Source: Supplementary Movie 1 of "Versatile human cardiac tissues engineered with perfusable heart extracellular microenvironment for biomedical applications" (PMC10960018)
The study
The authors build roughly millimetre-sized human cardiac tissues from cardiomyocytes and cardiac fibroblasts derived from human induced pluripotent stem cells, plus human umbilical vein endothelial cells (mixed 2:1:1). The cells are embedded in a hydrogel made from decellularized pig heart (heart extracellular matrix, HEM). They test how this matrix and medium flow in a microfluidic chip affect the tissues.

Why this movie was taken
It is part of the functional assessment of the tissues. It shows one tissue of the HEM-Cf group (HEM hydrogel, cultured in a chip on an axial rocker that moves the medium) on day 14 after fabrication. Single panel, apparently transmitted-light (bright-field) with no fluorescent marker; the large dark body is the tissue. No electrical pacing or drug is described for this recording. The printed clock runs in whole seconds from 00 to 14. Scale bar 200 µm. A separate movie shows calcium imaging.

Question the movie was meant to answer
Does the tissue show contractile movement without external stimulation, and if so, what are its timing and its distribution across the tissue?

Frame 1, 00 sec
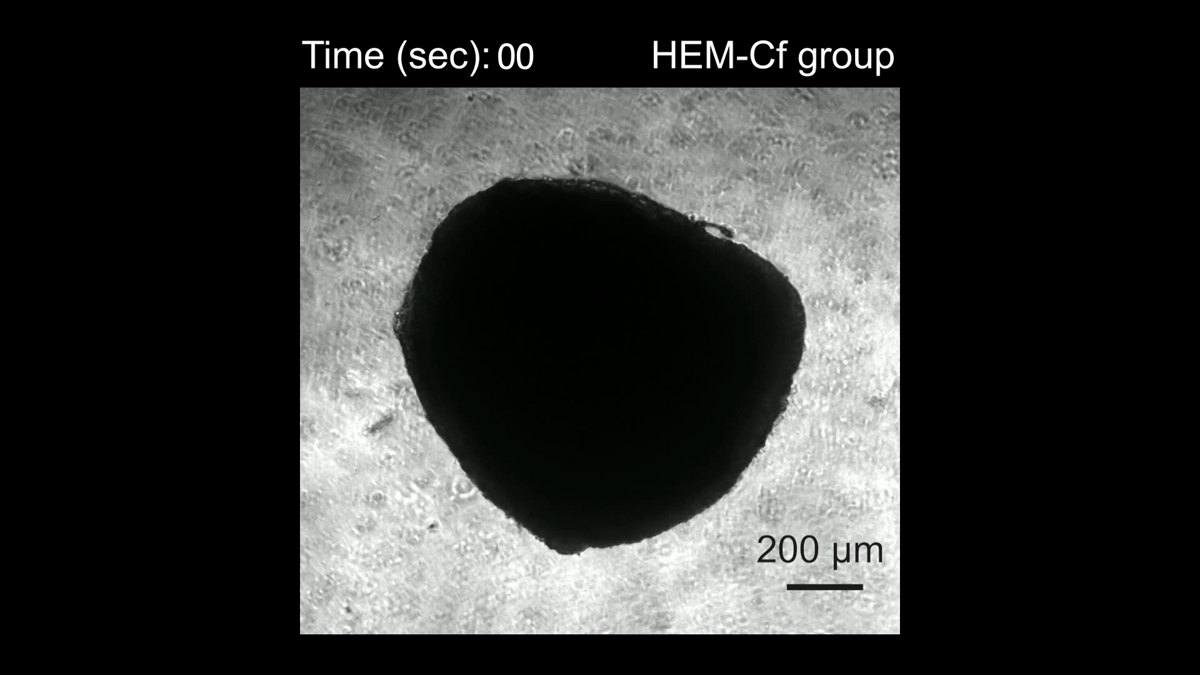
By day 14 the cardiomyocytes, cardiac fibroblasts and endothelial cells have consolidated with the heart-matrix gel into one compact tissue about 1 mm across, so dense that almost no transmitted light passes through it. Its continuous, rounded outline suggests that cells have pulled the gel together, probably with fibroblasts doing much of that work, though this frame cannot show the history or tell the cell types apart.

In cardiac tissue generally, a beat starts when a cell depolarizes. Calcium enters through L-type channels and triggers further release from the sarcoplasmic reticulum, sarcomeres shorten, and calcium is then pumped away so the cell relaxes. Stem-cell-derived cardiomyocytes are immature enough to fire on their own, and gap junctions can spread that impulse so that many cells shorten together. Fibroblasts and matrix carry the force; endothelial cells support the tissue and may form vessel-like structures.

With no pacing described, rhythmic movement would point to an internal pacemaker, and its spread would show how well the tissue is coupled. Because the interior is opaque, the evidence must come from the rim: the thin, rough margin and the small loop of cells or matrix lifting off one shoulder. A single frame cannot say whether the tissue is resting or mid-beat; it serves as the reference shape.

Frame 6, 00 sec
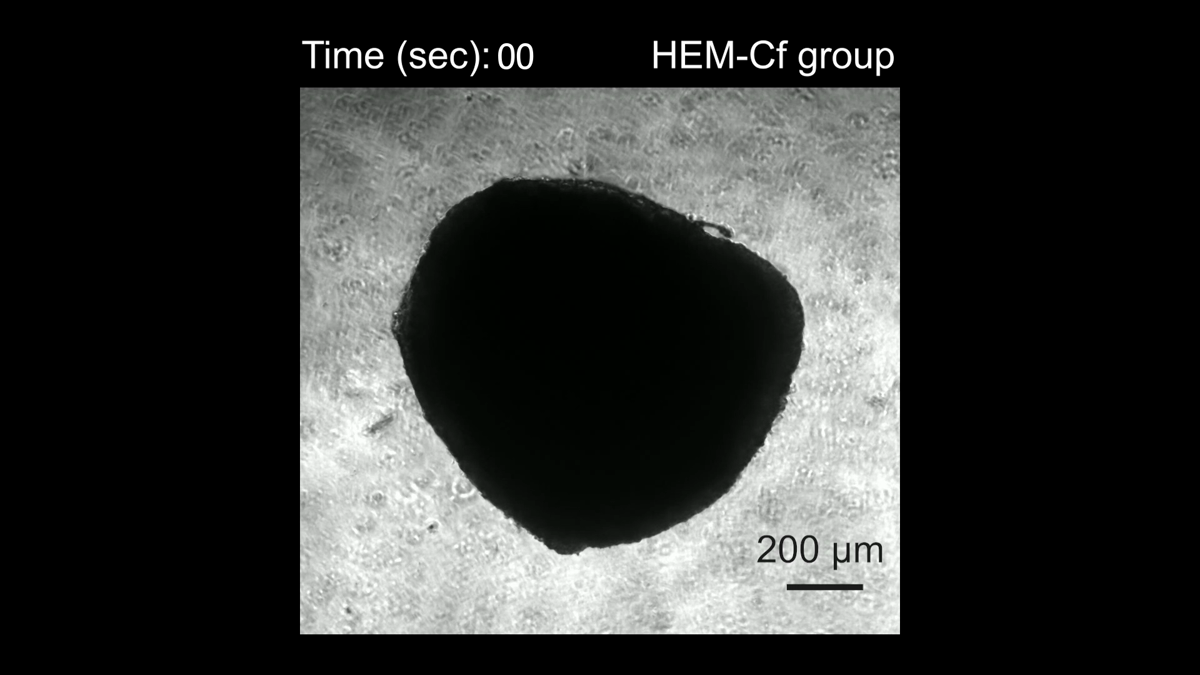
The tissue as a whole is easing sideways without any pacing described, probably as its cardiomyocytes change their tension, although the interval is too short to show a complete beat. Within the same clock second, the flank with the rough cellular margin moves outward by about 5 µm while the opposite flank moves inward by about 3–4 µm, quickly at first and then almost stopping. The background features stay in place, so camera drift is unlikely.

The small loop on the shoulder and the lower tip slide the same way by 2–3 µm, and the gap beneath the loop keeps its size. The tissue is therefore mostly being carried along here, with little visible change of shape. A movement that fades like this would fit cells relengthening and stretched matrix recoiling after an earlier pull better than the start of a new one, since shortening in heart muscle generally begins abruptly.

The outline alone cannot tell contraction from relaxation, and medium movement could nudge the whole tissue. A return to the starting shape, followed by repeats, would make spontaneous beating the stronger explanation.

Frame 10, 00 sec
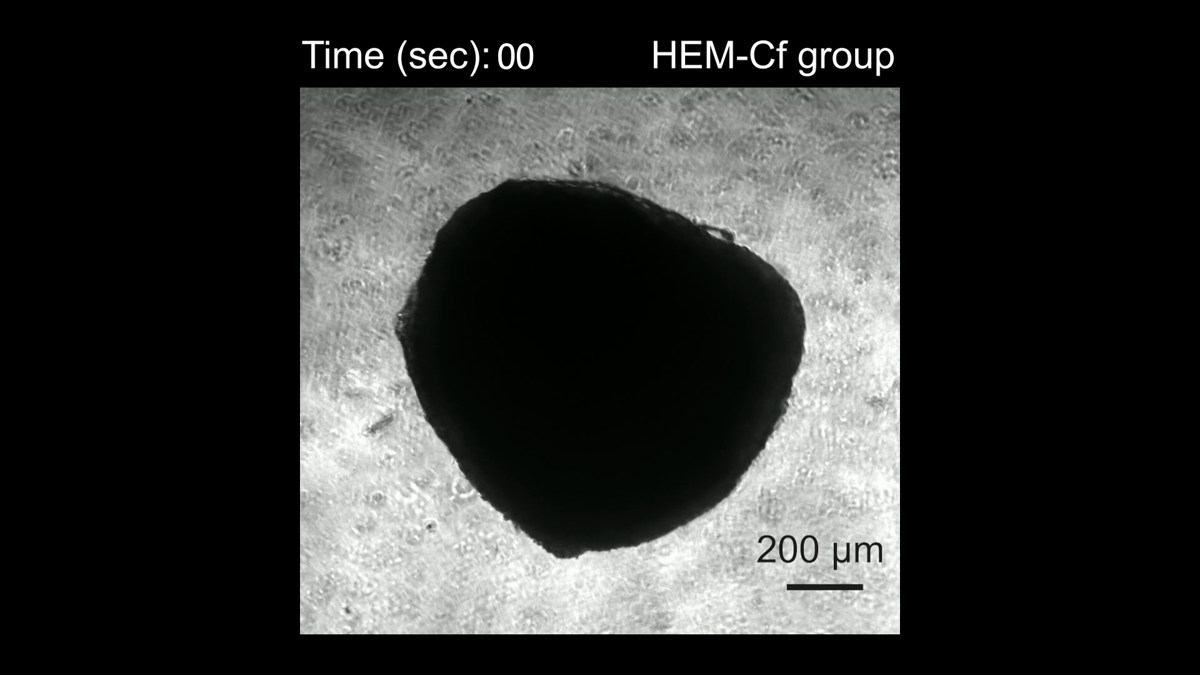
The tissue now appears to be contracting: its rough-margined flank, which drifted outward before, reverses and pulls inward by about 6 µm, and the adjoining upper shoulder is drawn in by about 14 µm. After a brief near-still phase, the movement begins abruptly, within about 0.1 s. This fits a shared calcium rise that makes many cardiomyocytes shorten together, and is too fast for fibroblast-driven remodelling.

As the shoulder tightens, the lower tip pushes outward by about 10 µm and the opposite flank shifts outward by about 4 µm. Much of this is the whole tissue swinging toward the tip and the opposite flank, as it would if it were attached or resting unevenly and pulled against that support. It also changes shape slightly: it narrows between the flanks by about 6 µm and lengthens toward the tip by about 8 µm, each less than 1% of its size. Wet tissue barely compresses over such times, so shortening across one axis probably pushes it out along the other. The gap beneath the small loop narrows, supporting local strain at the rim.

The preceding outward drift may have been relaxation from an earlier beat. Some out-of-plane tilting could contribute, and the silhouette cannot reveal where activation began.

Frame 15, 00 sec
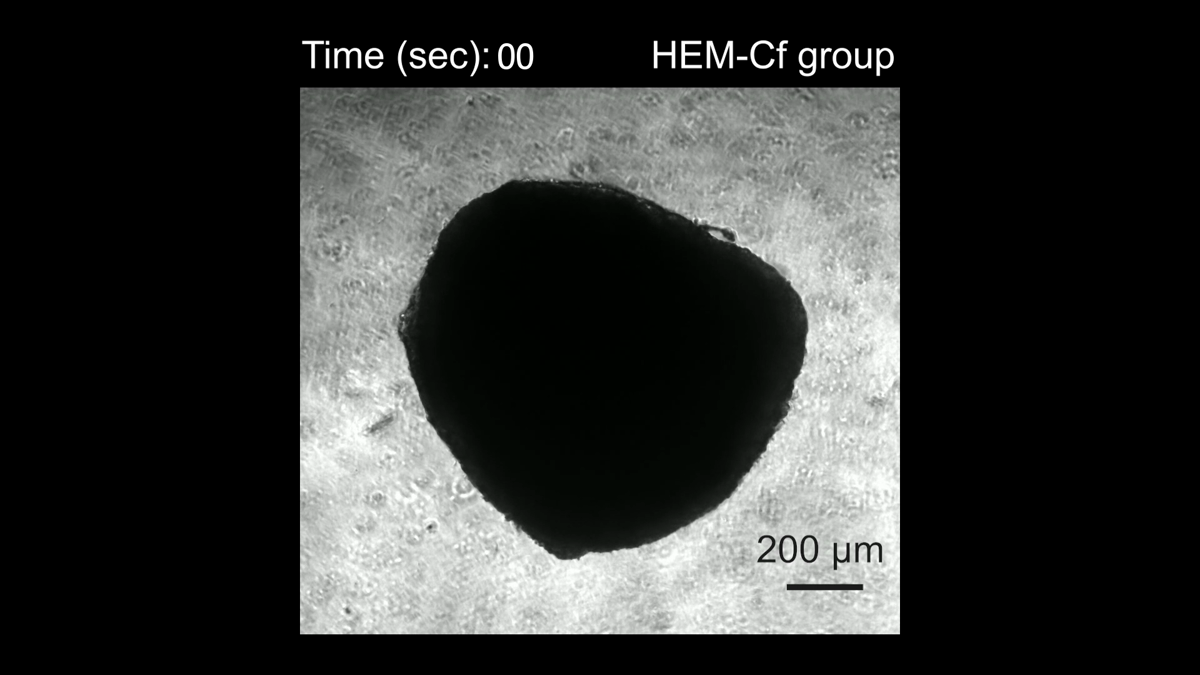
The tissue is still in the active part of the movement, probably reaching peak shortening: the rough-margined flank keeps moving inward by about 7 µm, and the opposite flank moves outward by a similar amount. Most of this shift comes early in the interval and then stops. In cardiac muscle generally, shortening slows like this as active force comes into balance with the elastic resistance of matrix and neighbouring cells.

The two flanks move in the same direction and the width changes by only 1–2 µm, so this stage is mainly whole-tissue displacement, with a turn of about half a degree. The narrowing and lengthening were nearly complete already, which suggests that the cells shorten first and the whole body then goes on swinging against its support. The gap beneath the small loop partly reopens, so the loop is probably a loosely attached strand that reports surface movement passively rather than driving it.

The lower tip stays close to its displaced position, and return has barely begun. Relaxation, and with it a complete beat, therefore remains to be shown.

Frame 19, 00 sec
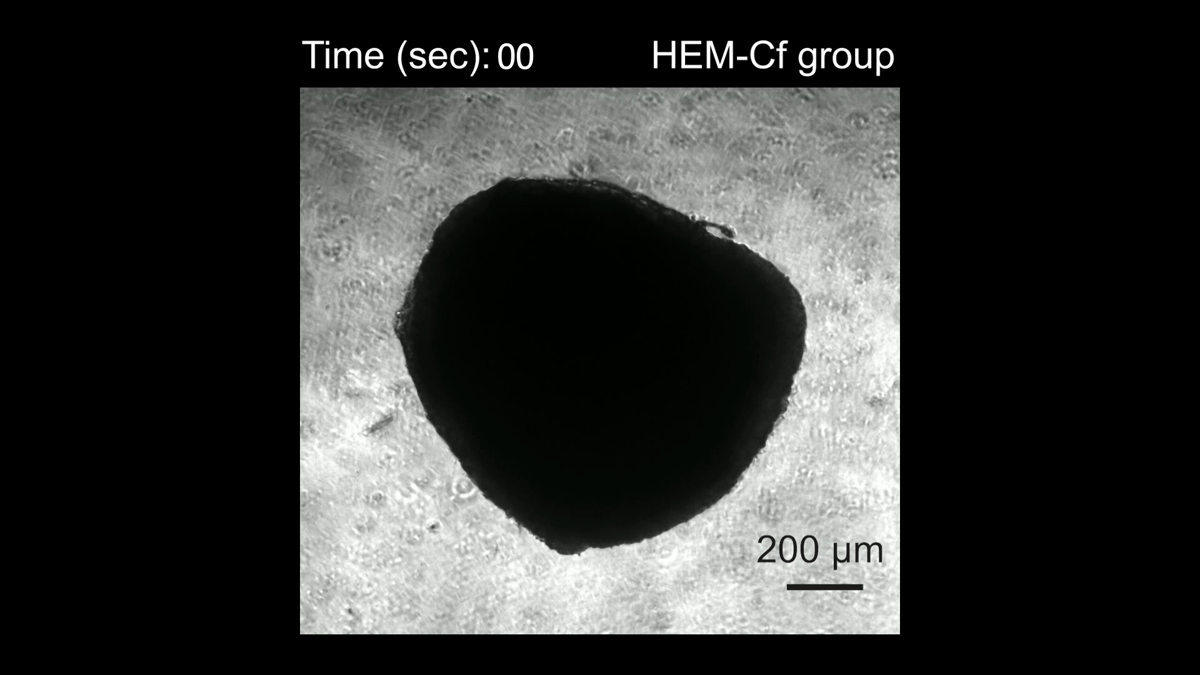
The tissue now begins to recover, probably because its cardiomyocytes are relaxing. After a brief hold, the lower tip retracts by roughly 13 µm, while the rough-margined flank swings back outward by about 6 µm and the adjoining shoulder by about 15 µm. Each reverses its earlier displacement, which supports a contraction-relaxation cycle over a one-way slide or slow remodelling.

In cardiomyocytes generally, SERCA returns calcium to the sarcoplasmic reticulum and sodium-calcium exchange exports the rest. Cross-bridges then detach, and stretched matrix and cells can spring back. The short hold fits a balance between active force and this elastic load before force falls.

The tissue widens again by about 6 µm as its length toward the tip shrinks, so it is changing shape as well as shifting. The shift toward the tip is almost undone, yet the sideways shift is only about half recovered at both flanks. The several regions recovering together suggest mechanical coupling, but not necessarily synchronous electrical activity. The outline cannot prove which phase is active shortening, although in the separate calcium recording, of what looks like the same tissue, calcium rises about 40 ms before this kind of movement and falls as it reverses. One reversal does not establish a rhythm.

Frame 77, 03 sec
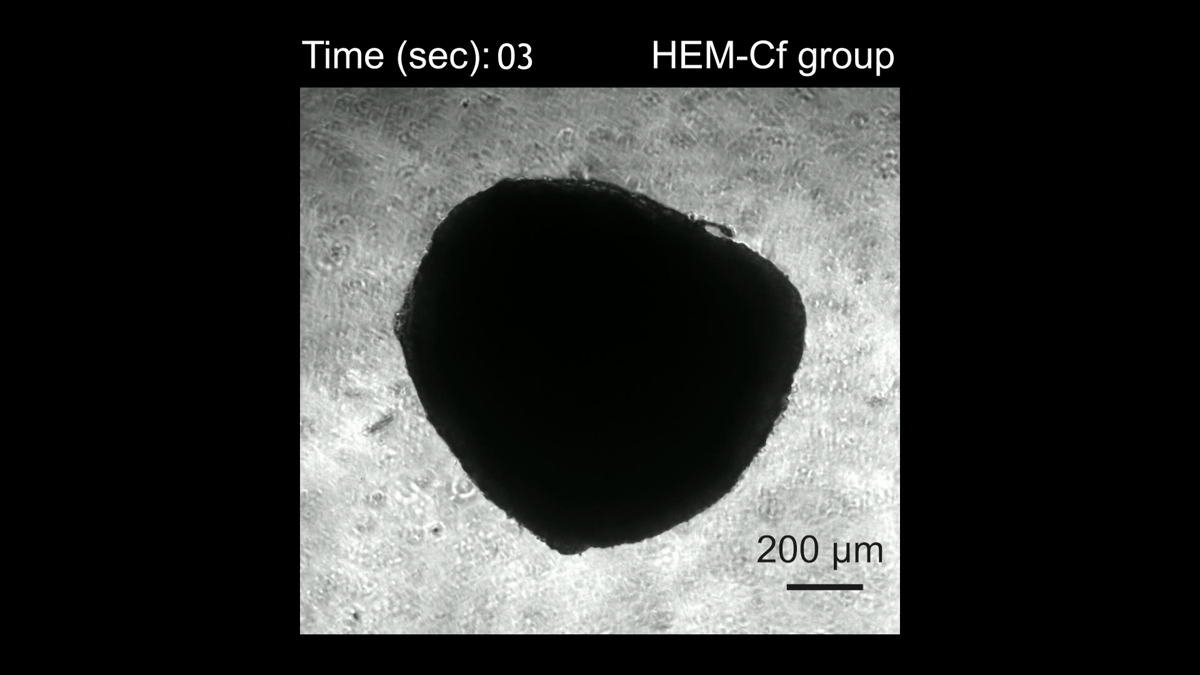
The tissue now shows a repeating beat: over about 0.8 s (roughly 75 beats/min) it goes through the same sequence as before. The rough-margined flank drifts slightly outward during a quieter phase. In about 0.2 s it then pulls inward as the lower tip pushes out by 10–15 µm and the opposite flank shifts outward, and after a brief hold these regions return. This answers my earlier reservation that one reversal does not make a rhythm. It also supports reading the abrupt phase as shortening and the quiet drift as late relaxation.

The outline returns almost exactly to its earlier shape, so the matrix behaves elastically, with no visible creep or slide after several beats. With no pacing described, a pacemaker within the tissue is likely. In immature cardiomyocytes generally, weak inward-rectifier current, pacemaker current and calcium cycling allow self-firing. The repeated pattern fits a coupled tissue with uneven stiffness or muscle content, but the outline cannot locate the pacemaker or prove electrical synchrony.

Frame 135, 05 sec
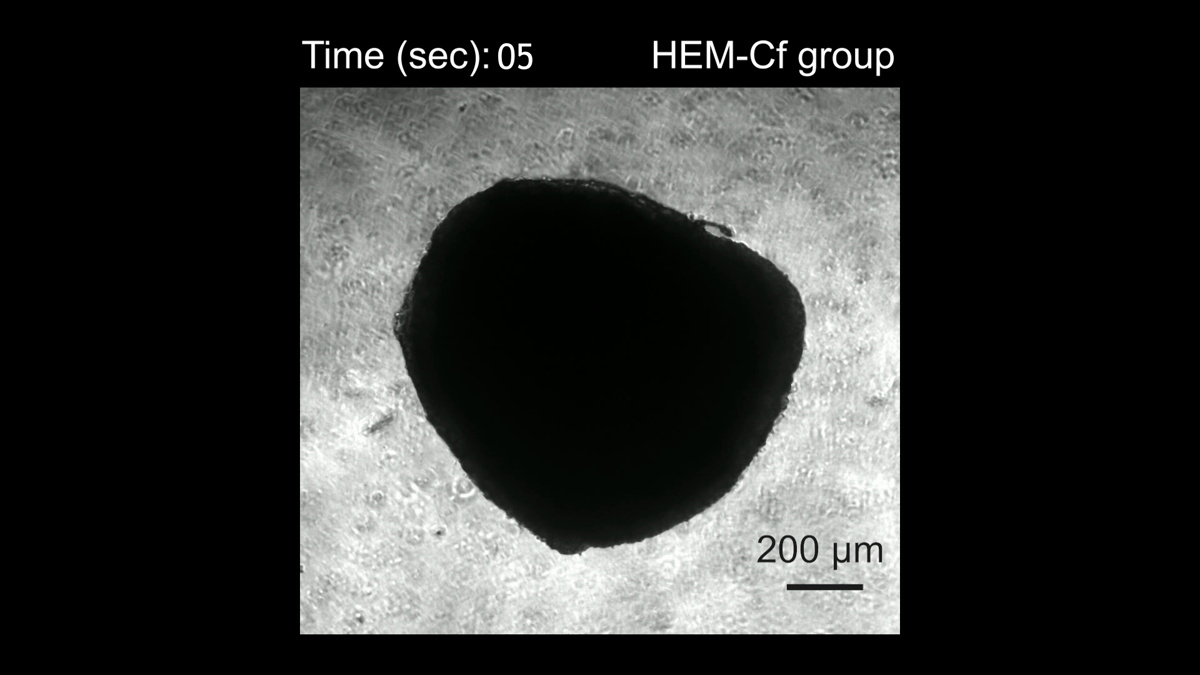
The tissue keeps beating in the same pattern, with no visible change in its working state: a sampled beat again takes about 0.8 s, close to 75 beats/min, and ends with almost exactly the earlier outline. Matching timing and reach suggest that the internal pacemaker is steady and that the cells recover enough between beats to repeat the same pull, although two or three beats cannot rule out slower drift.

The division of time within the beat is clear. During the quiet phase the opposite flank eases inward, then the lower tip pushes out by roughly 13 µm in about 0.1 s, stays out for about 0.2 s and retracts in a similarly short time. The large movements therefore fill only about half the cycle. In cardiomyocytes generally, the quieter part lets calcium stores reload and ion channels recover while pacemaker cells depolarize toward threshold. Because the same regions move in the same order, activation probably follows a similar path each time, though the opaque interior hides it.

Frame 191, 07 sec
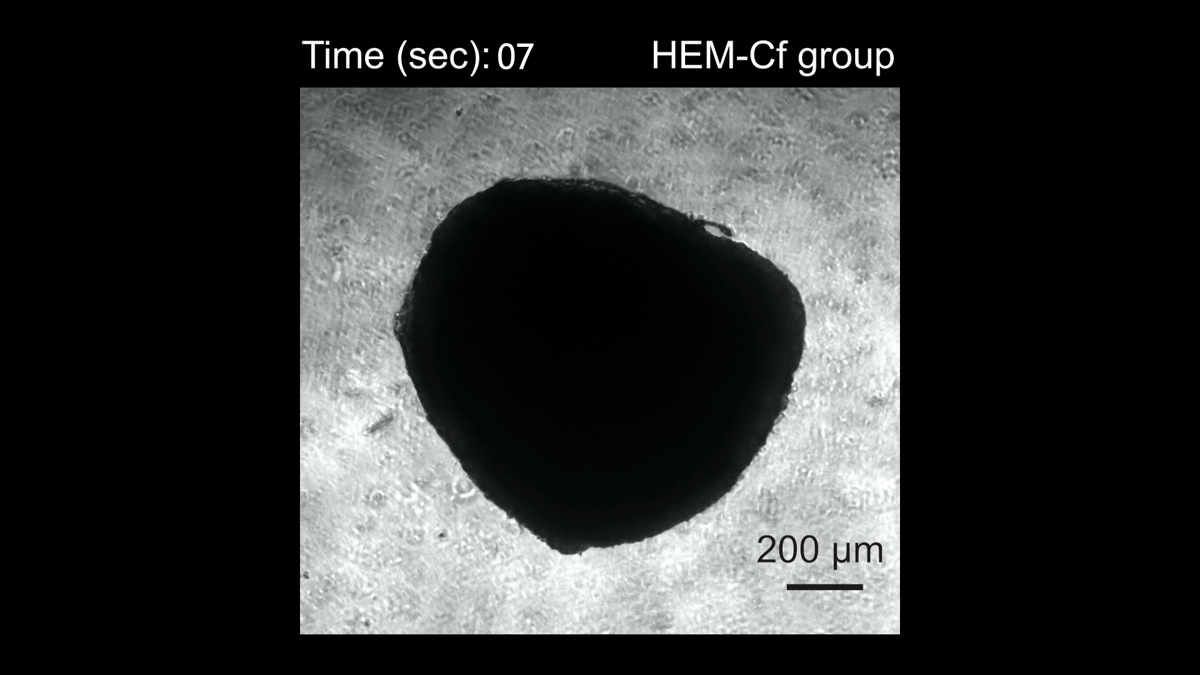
The tissue's working state has not visibly changed: about two seconds later it still beats every 0.8 s or so, pushes its lower tip out by roughly 13 µm and settles back to nearly the same outline. Two loose particles in the medium jog to and fro by about 8–10 µm with each beat and creep onward by about 10 µm between beats. The one below the rough flank moves against the flank's inward pull while the one above the tissue moves with the body, so the beating tissue is more likely stirring the medium than being pushed by it.

The directions of movement do not keep exactly the same time. The tip moves abruptly and is almost fully back while the opposite flank, displaced by up to about 10 µm, is still out. The rough flank is late too: both flanks recover roughly 0.1 s after the tip and then ease sideways together through the quiet phase. The lag therefore belongs to the sideways swing of the whole tissue and not to slow relaxation of one flank. In engineered heart tissue, conduction averaging about 39 cm/s has been measured along tissues paced at 1 Hz [PMC13710728], which would cross a millimetre in a few milliseconds. Even several times slower, conduction alone would not give 0.1 s. Viscous drag, elastic attachment or slight rocking is more probable.

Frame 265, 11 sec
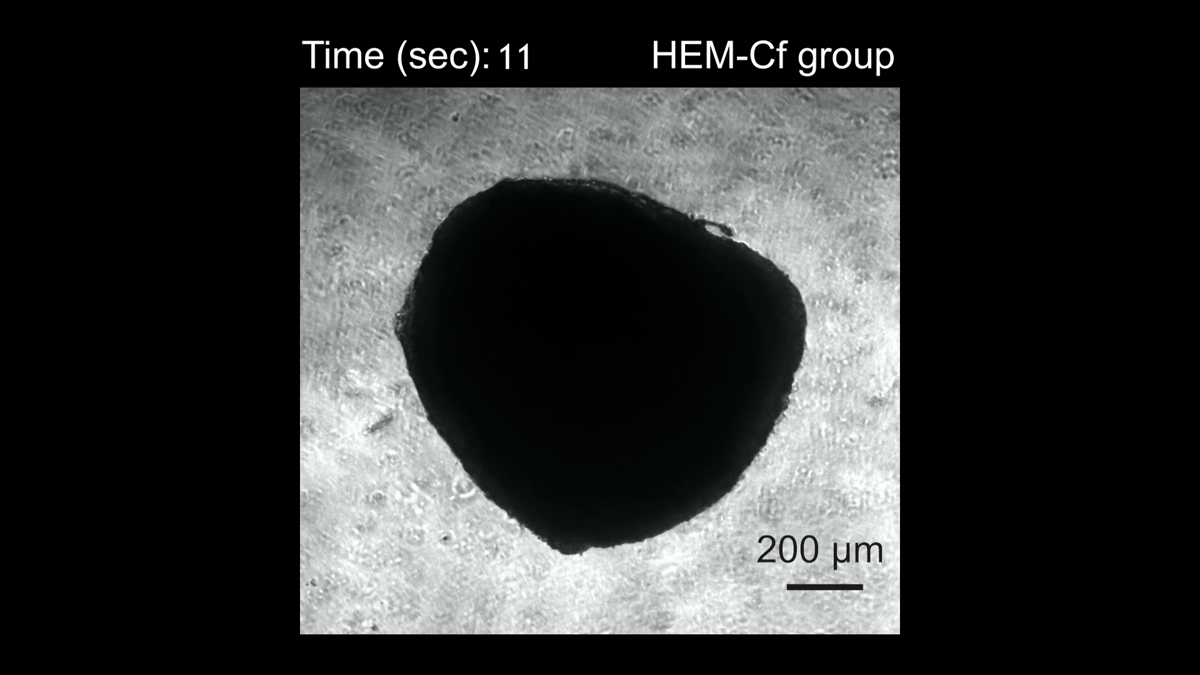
The tissue's working state still has not changed. About four seconds on, one beat again takes roughly 0.8 s, pushes the lower tip out by about 14 µm and ends on almost the same resting outline, shifted by only 2–3 µm. The rest shape matters here: if calcium were building up in the cardiomyocytes, or cross-bridges were failing to release, the tissue would probably settle in a more contracted shape, and no such shrinkage is visible. In steadily beating cardiomyocytes generally, calcium entry and removal balance over each cycle, with ATP powering both cross-bridge cycling and calcium pumping.

The lag also repeats. The opposite flank, displaced by up to about 10 µm, stays out while the tip is already retracting, and the rough flank is equally late in swinging back. This makes a chance nudge an unlikely cause and favours a built-in property of how the body swings, such as the way it is attached, the drag of the medium or the arrangement of its muscle, though a reproducible tilt remains possible. The movement at the rim cannot show whether cells in the opaque core contract too.

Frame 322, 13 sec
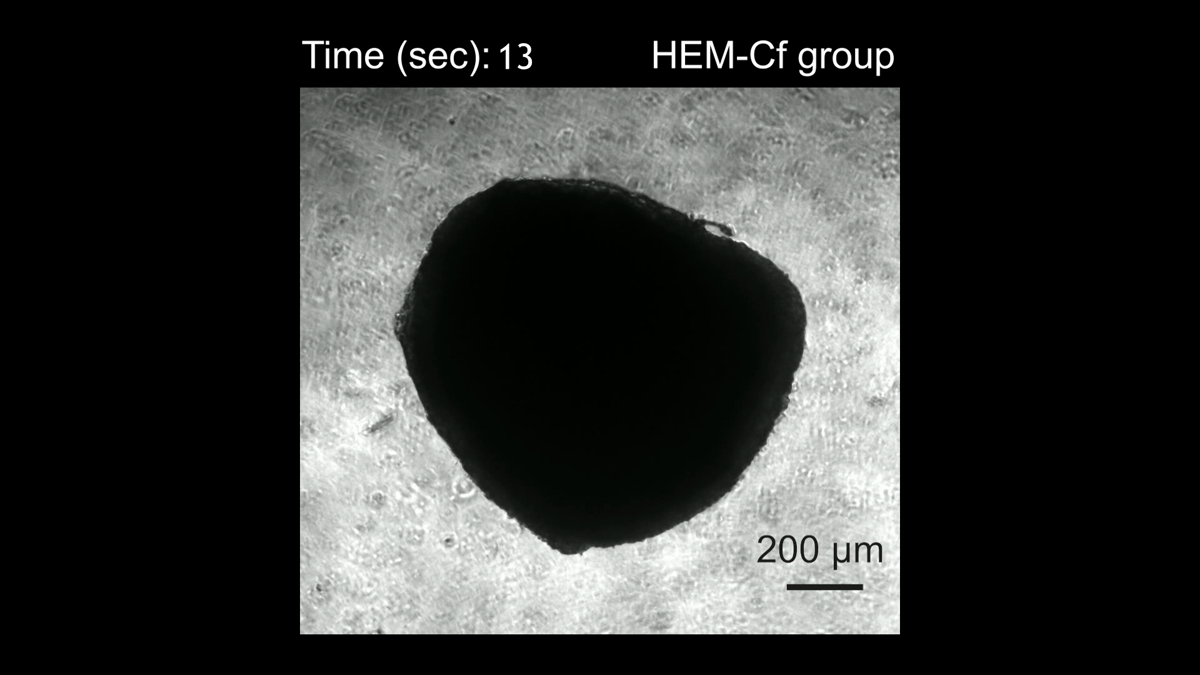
The tissue remains in the same working state: the sampled beat again lasts about 0.8 s, the lower tip pushes out by roughly 14 µm, the opposite flank moves out by about 10 µm and recovers later, together with the rough flank, and the outline ends almost where it was two seconds before. Loose particles in the medium creep on by about 10 µm meanwhile, so the tissue probably keeps its place by its own elasticity and attachment.

So the tissue very probably beats spontaneously at 75–80 beats/min, regularly in every beat so far, with movement spread unevenly around the rim.

Sustained beating needs ATP, and oxygen diffusion is generally limited to about 100–200 µm in engineered tissue [PMC10295847]. The outer layers probably do much of the pulling, while cells in the millimetre-wide core may be less well supplied. Rocker-driven medium flow during culture should improve supply at the surface, but one tissue without a static control cannot show its benefit, nor can the silhouette measure force.

